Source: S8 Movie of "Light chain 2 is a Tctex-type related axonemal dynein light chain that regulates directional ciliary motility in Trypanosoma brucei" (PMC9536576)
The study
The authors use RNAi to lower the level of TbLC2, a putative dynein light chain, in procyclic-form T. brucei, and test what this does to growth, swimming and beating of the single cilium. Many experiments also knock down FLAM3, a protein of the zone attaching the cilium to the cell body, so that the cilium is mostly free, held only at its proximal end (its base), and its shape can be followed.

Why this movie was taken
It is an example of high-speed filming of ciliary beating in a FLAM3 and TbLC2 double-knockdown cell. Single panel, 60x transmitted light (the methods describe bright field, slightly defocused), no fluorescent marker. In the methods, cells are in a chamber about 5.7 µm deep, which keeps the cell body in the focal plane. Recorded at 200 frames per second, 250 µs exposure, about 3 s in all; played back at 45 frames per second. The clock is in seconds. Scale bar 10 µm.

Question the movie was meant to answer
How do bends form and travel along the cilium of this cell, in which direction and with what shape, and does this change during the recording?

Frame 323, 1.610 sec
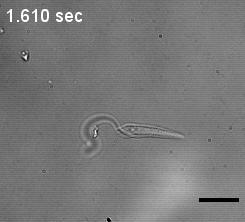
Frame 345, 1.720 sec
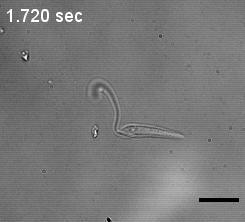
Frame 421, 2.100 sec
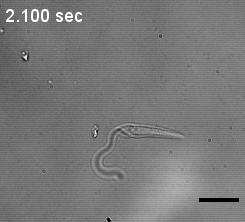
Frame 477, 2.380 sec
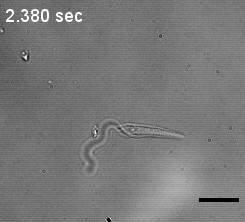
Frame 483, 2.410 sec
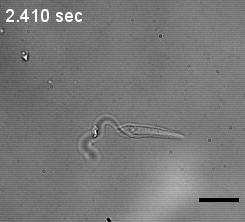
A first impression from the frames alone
Switching from tip-to-base to base-to-tip turns existing bends round in mid-shaft. Seen (earlier frame-by-frame notes): near 1.565 s a tip-born bend comes in to about 7.5 µm, stops and goes back out to 11–12 µm. Its opposite-sign neighbour also turns. Near 2.28–2.30 s, bends at about 6, 8.5 and 12 µm all turn outward together at about 50 µm/s without decaying first. Established: trypanosomatid reversal is usually described as a change of initiation site, with new waves starting at the other end. Inference: propagation direction can be flipped along the whole outer shaft almost at once, while the curvature pattern is kept. A fast signal, or a change in the phase relation between sliding at neighbouring positions, would fit better than a new wave displacing the old one.

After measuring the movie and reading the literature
Trypanosome cilium turns existing bends around mid-shaft
In two filmed trypanosome cells, bends travelling in along the cilium stopped part-way and went back to the tip when the beat direction switched, much as has been described for the related parasite Leishmania.

The single cilium of Trypanosoma brucei normally beats from tip to base and sometimes switches to base-to-tip. The first reader noted that at two switches, bends already travelling inward seemed to turn round without fading.

The turning is real for the leading bends, but the stronger claim does not hold. I traced the cilium and built curvature kymographs. In 3 of 3 turns that could be traced in this one cell, the leading bend stops near 10-12 um from the base and goes back out with its curvature kept. Of three inner neighbours only one kept its curvature; both inner bends of event 2 fell to about zero and regrew. For those two, replacement, superposition or a change in projection cannot be told from turning. The basal 3 um moved outward only about 0.1 s later, so the whole shaft does not flip at once.

Outward travel in events 1 and 2 ran at about 30-60 um/s against 80-130 um/s inward. Neighbouring bends turned within 1-2 frames of each other. In all three comparisons the inner bend was fitted slightly earlier, within or close to the error, so a fast spread from the base fits as well as simultaneity.

In event 1 the cilium lies over a stuck particle just before turning, and contact may have prompted it. Event 2 happens clear of the particle. No duplicated frames or drift were found. A second cell, moving freely in S6, also brings a bend in and sends it back out; this was partly judged by eye. The bend before it flattened without clearly turning. S7 and S9 cannot test it. Both informative cells are FLAM3+TbLC2 knockdowns, so dependence on TbLC2 is untested, as are calcium, cAMP and the mechanism itself.

The source paper reports switching, dwell times and asymmetry; in the passages, Fig 7 and word-searched letters I found no account of turned bends. The S10 and S11 images were not available.

The premise that reversal is simply a new initiation site is incomplete. A Leishmania study states that switching begins with a tip-to-base wave that stalls, reverses and moves to the tip. Our leading bends match this. T. brucei reversals with superposed waves are also known. What is left as new is the case in T. brucei and the close timing of neighbours in two events; a change of sliding phase remains an inference.

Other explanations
1. Inward bends decay and separate outward bends replace them, or opposite waves superpose. For: both inner bends of event 2 reach about zero and regrow; an S6 bend flattened; PMC3499580 reports superposed waves during alternation. Against: leading bends in 3 of 3 turns and the event-1 neighbour keep their curvature. Probability 0.4 for the inner bends of event 2, 0.1 for leading bends.
2. Contact with the stuck particle. For: in event 1 the cilium lies over it from frames 309-311, just before the turn. Against: it does not move measurably; event 2 happens clear of it; S6 turns in a moving cell. Probability 0.15 as trigger of event 1, under 0.05 generally. Wall contact cannot be excluded in a shallow chamber.
3. Out-of-plane rotation or focus change mimicking a moving bend. For: the outer cilium is defocused; the S6 cell rotates; only projected shape is measured. Against: stable traced length, fixed body, tracks over 4 um with constant sign. Probability 0.1 as main cause; it may explain part of the fading.
4. Tracking or duplicated-frame artefact. Visible in raw frames, no duplicates, same turn frames with and without smoothing in time. Below 0.02.
5. Static curvature established from base to tip pushes the bend outward (reading in PMC7595685). For: inner bends are fitted slightly earlier. Against as sole cause: the lag is within error and the basal bend moves late. Probability 0.45 as a contributor.

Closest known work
PMC7595685 (opened, passages), Leishmania, 100 Hz: switching begins with 'a tip-to-base wave that stalls and then reverses, giving a bend that gradually propagates towards the flagellum tip'; later tip-born waves fail to pass it; then base-born waves take over. Same: stall, return to tip, slow outward travel; a weak tip-born bend also stays outside the turned bend here (frames 459-467). Left as new: another genus (2 knockdown cells with freed cilia) and 5-ms timing of neighbouring bends in two events.
PMC3499580 (opened, passages), T. brucei: beat reversal, 13.1 Hz base-to-tip against 18.3 Hz tip-to-base, superposed waves when alternating. Same: reversal and slower reverse mode. Differs: no turned bend in the passages read.
PMC5383814 (opened, passages), sliding-control model: interference of opposite waves changes propagation direction in a transient. Theory only.
PMC5110981 (abstract only), Leishmania: cAMP induces wave reversal in reactivated axonemes. Possible trigger.
PMC6077706 was tried and not available.

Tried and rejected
Particle collision as general cause: not supported by event 2 and S6. Duplicate frames: none. Drift: none. Smoothing as source of the simultaneity: turn frames are similar without smoothing in time. Automatic tracing of S6 failed where the cilium is in focus or crosses the body; the second tracer jumped to halos and was discarded. Self-overlapping stretches of the main movie could not be traced. 'All three bends turn without decay' was dropped.

